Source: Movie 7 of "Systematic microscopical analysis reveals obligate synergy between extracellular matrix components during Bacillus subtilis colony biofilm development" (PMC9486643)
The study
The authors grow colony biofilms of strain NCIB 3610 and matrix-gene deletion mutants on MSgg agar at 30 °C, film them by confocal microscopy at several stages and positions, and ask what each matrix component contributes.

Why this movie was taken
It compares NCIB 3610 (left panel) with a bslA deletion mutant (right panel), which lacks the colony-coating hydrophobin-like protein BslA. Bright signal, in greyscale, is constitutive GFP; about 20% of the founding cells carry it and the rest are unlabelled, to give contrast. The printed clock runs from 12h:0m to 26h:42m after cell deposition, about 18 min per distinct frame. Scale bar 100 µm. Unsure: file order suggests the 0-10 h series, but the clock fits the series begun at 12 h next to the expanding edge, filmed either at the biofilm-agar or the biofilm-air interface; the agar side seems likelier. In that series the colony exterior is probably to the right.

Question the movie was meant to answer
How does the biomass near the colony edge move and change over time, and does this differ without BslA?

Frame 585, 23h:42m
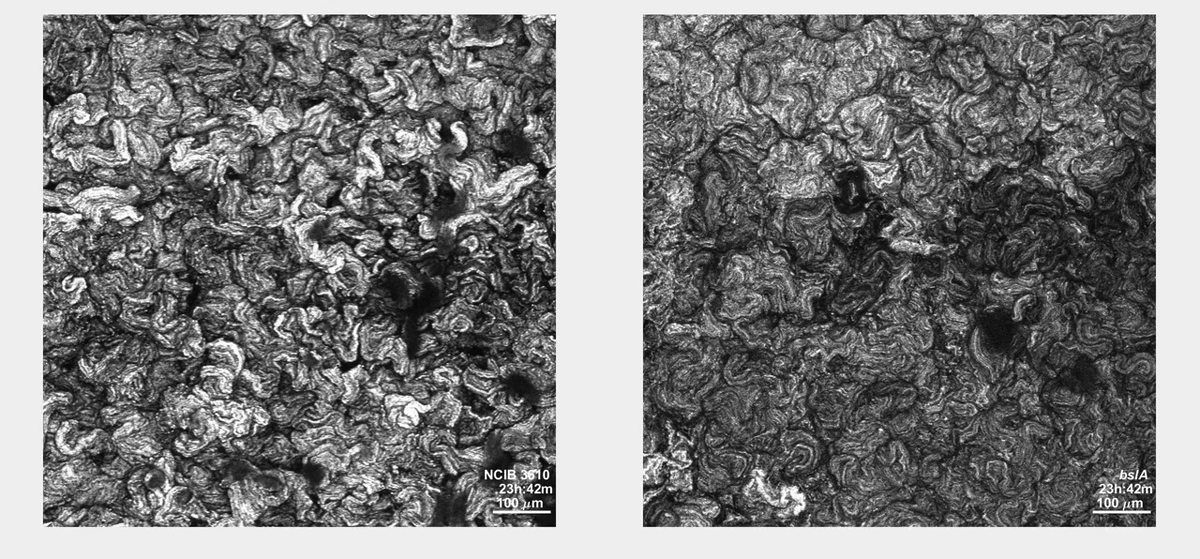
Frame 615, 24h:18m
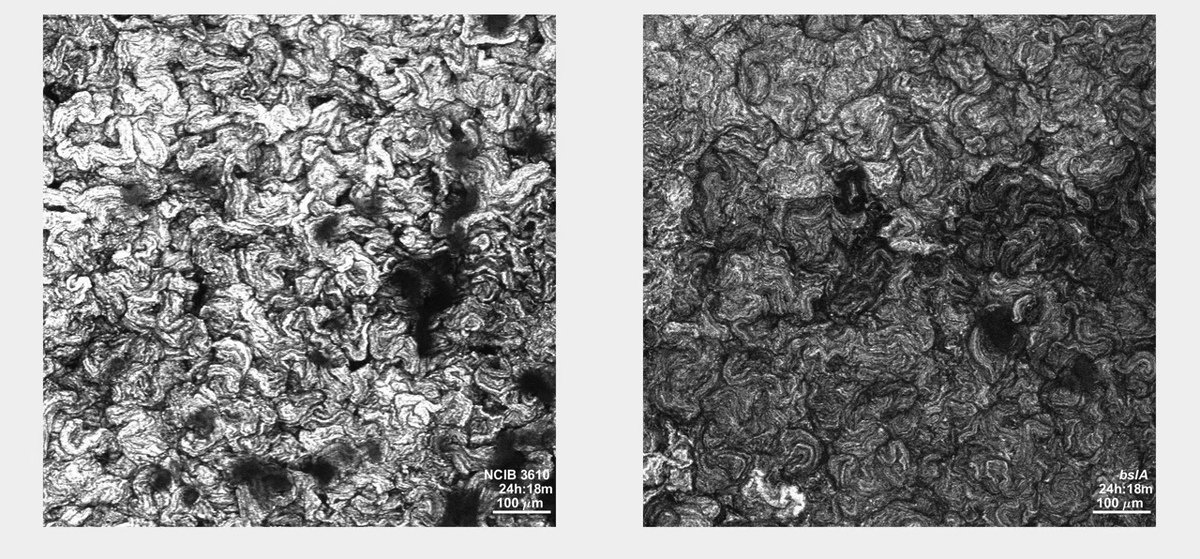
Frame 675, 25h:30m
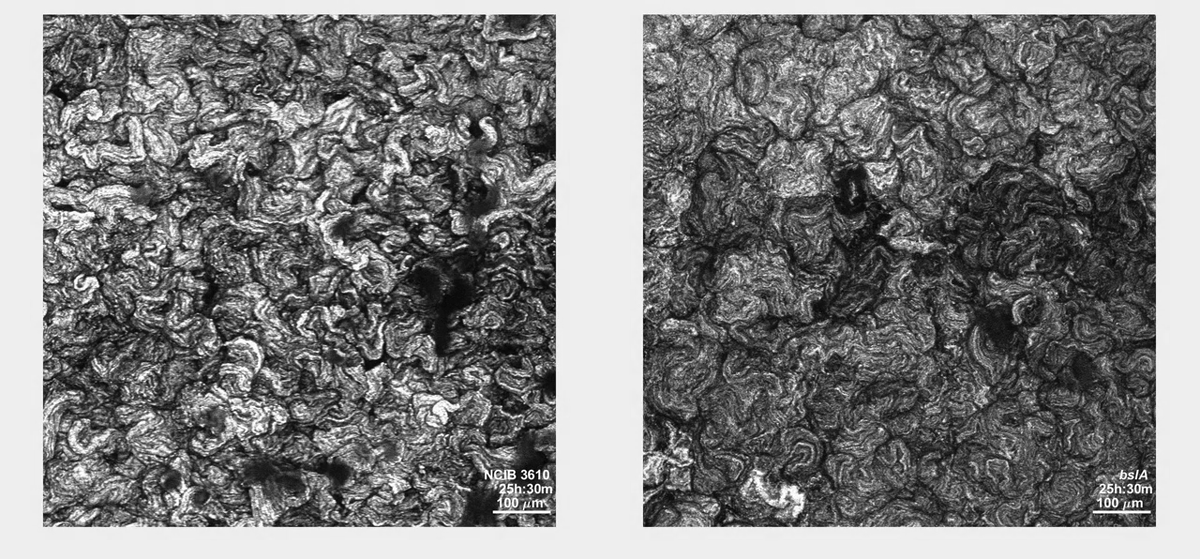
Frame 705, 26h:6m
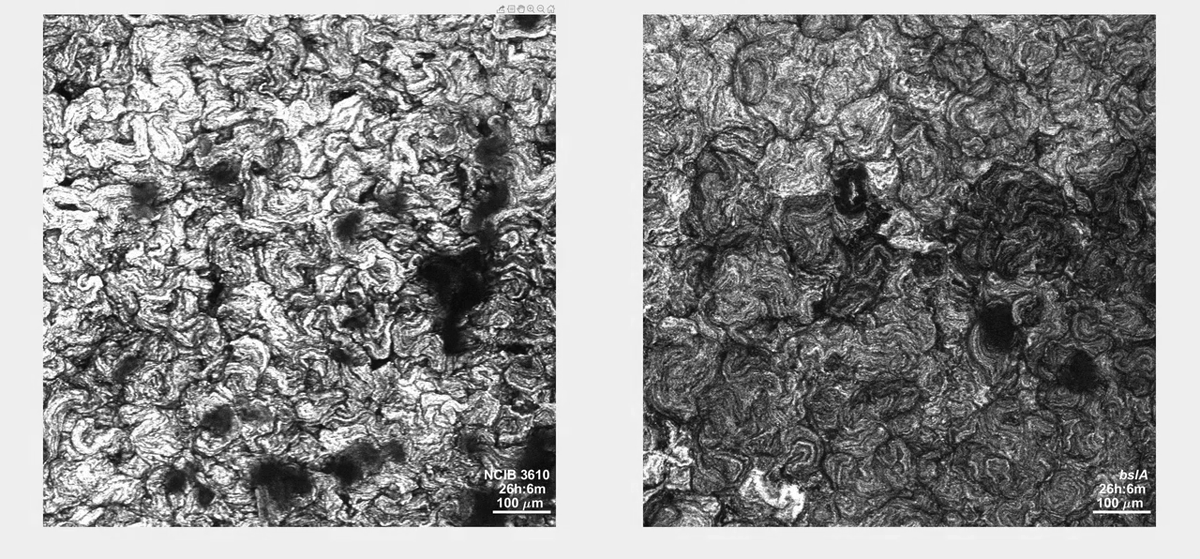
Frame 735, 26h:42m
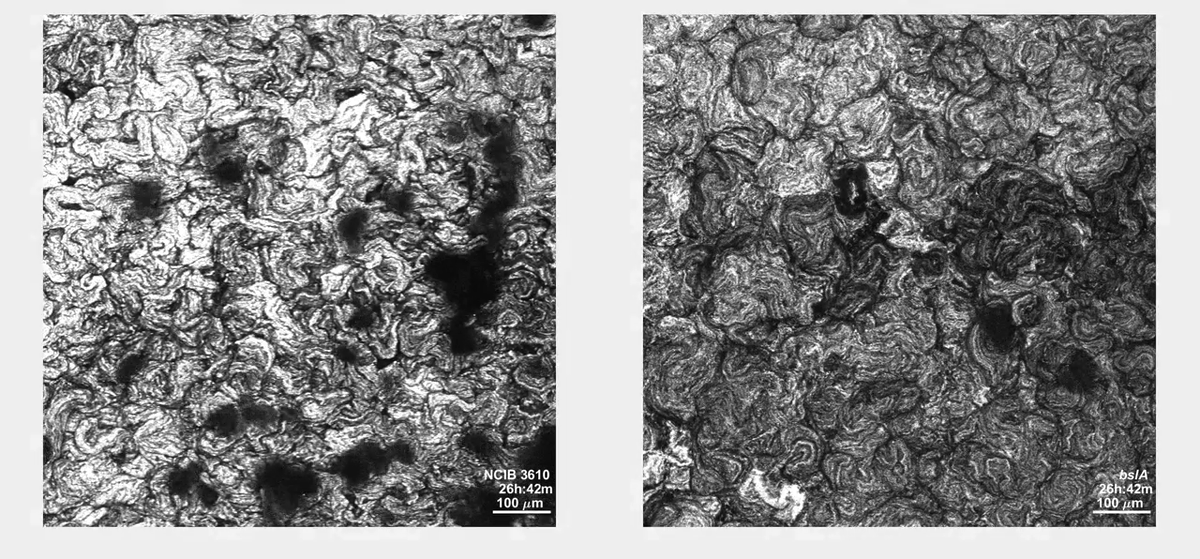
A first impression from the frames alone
Late dark patches gather into two bands, one across and one roughly along the flow. Seen: by 26h:42m patches nearly join in a band across the flow at the outer side, and a second row runs roughly along the flow in the lower flank, visible from about 24h and much wider at the end. The notes mention that some patches do not follow the cross-flow line, without describing a second alignment. Inference: compression along the flow would favour cross-flow wrinkles, whereas sideways confinement with extension along the flow would favour wrinkles along it. The along-flow row therefore fits the measured extension better, and two orientations could be the earliest segments of a wrinkle network. Few patches are present, so chance alignment is possible.

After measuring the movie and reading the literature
Dark patches in biofilm blink together between frames
The late dark patches in this one wild-type biofilm sit at fixed spots in the outward-moving tissue, but all 18 that could be followed fade and darken together from one frame to the next, so their apparent growth into two bands is probably largely an imaging effect, and their alignment is not clearly better than chance.

Two decisive tests could not be run: tissue height, because the movie is a maximum projection, and whether wrinkles form later, because filming stops at 26h:42m.

The wild-type biofilm near its edge flows outward and late in the movie shows blurred dark patches. The reader saw a band across the flow and a row along it, read as two wrinkle directions.

The patches exist, about 20 of them at the end. They ride with the tissue, and the outer one traces back to a dark patch at about 13 h. They do not gather: four of four tracked pairs move apart. They nearly join because each footprint enlarges.

That enlargement is unsteady and shared. All 18 trackable patches lighten together in four intervals after 23 h and darken together in the last one, so the final widening is partly a jump. Each follows the mean of the others (r at least 0.91 in absolute grey). Sixty control sites follow panel brightness instead and do not share the patch mode. Sharp bundles return within 18 min where it was dark. A shifting focal stack over raised, or perhaps sunken, tissue is the best explanation, but it is inferred. Patches lighten when the panel is sharper. Against it, the bslA panel does not flicker in step. In the one other wild-type air-side movie, 8 of 11 dark sites change in step and 3 do not, and its total dark area barely follows sharpness. Some slow change is real: all 18 are darker at 25.5 h than at 23.1 h, though only 5 darken steadily across the three like frames.

The alignment is weak. With the big patch removed and the direction fixed, the along-flow row passes in 5 of 8 frames; with direction free, in none. The perpendicular pair passes in some dark frames but not in lighter ones.

The mechanical argument is half right. Stretch along the flow (2.6% per hour) exceeds stretch across it (0.7%), but both are positive, so no sideways shortening is visible. Hidden stress is untested.

The paper's Movie 25 legend fits this file. The text and figures I opened (Figs 1, 3, 6, 7) report flow, not patches. The stress idea is published for V. cholerae (PMC6453567), and B. subtilis folds with weak GFP interiors for the agar side (PMC7823598).

For this one field, the spots are real, and their late assembly into two bands is probably mainly an imaging effect plus chance.

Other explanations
1) Early segments of a two-direction wrinkle network set by stress (about 10%). For: stretch along flow 2.6 %/h exceeds 0.7 %/h across at 22.8-26.7 h; the along-flow row passes a fixed-direction test in 5 of 8 frames; slow darkening in 18 of 18. Against: stretch is positive both ways, so no visible sideways shortening; 0 of 8 frames pass with direction free; neighbours separate. Hidden compressive stress (growth outpacing stretch) and height are untested.
2) Sunken spots, cavities or real low-GFP wrinkle interiors (about 30% as the nature of the spots). PMC7823598 describes B. subtilis channels or wrinkles with weak GFP inside and bright walls, and the source mentions fluid-filled cavities. Does not by itself explain the common jumps.
3) Local cell death or GFP loss (about 5%): 18 of 18 recovering within one 18-min interval speaks against it.
4) Lamp or gain flicker (about 5%): patches do not follow panel brightness, controls do.
5) Condensation or debris on glass (about 5%): patches move with tissue; a whole-field optical haze is not fully excluded.

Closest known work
PMC6453567 (opened, passages): V. cholerae on agar; rim expansion partly relieves radial but not tangential compression, giving radial features, without local death at the periphery. Same mechanical idea; other species, millimetre scale, with topography. PMC7823598 (opened, passages): B. subtilis, agar side, folds with weak GFP interior and bright walls at maturity; same dark appearance, but later, other side, no in-step jumps. PMC9486643 (source, opened): same movie type, flow rate only. PMC7023499, PMC5674941, PMC8157956, PMC9208754 seen as abstracts only. The B. subtilis cell-death wrinkling paper I recall was not found. Left over after these: only the slow in-place darkening of a few moving spots, cause untested.

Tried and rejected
Gathering by movement: four of four tracked pairs separate. Steady late widening: reversed four times after 23 h in all 18 patches. Normalisation artefact: absolute grey values co-vary too. Random placement with free direction: no excess in 8 of 8 frames, while an aligned control is detected. Strain method: a synthetic +2%/-1% deformation came back as +1.9%/-1.0%. Measurements against my reading: mmc3 dark area barely follows brightness or sharpness; 3 of 11 mmc3 sites out of step; bslA panel out of step; fixed-direction row and pair tests below 0.05 in several frames; steady like-frame darkening in only 5 of 18.

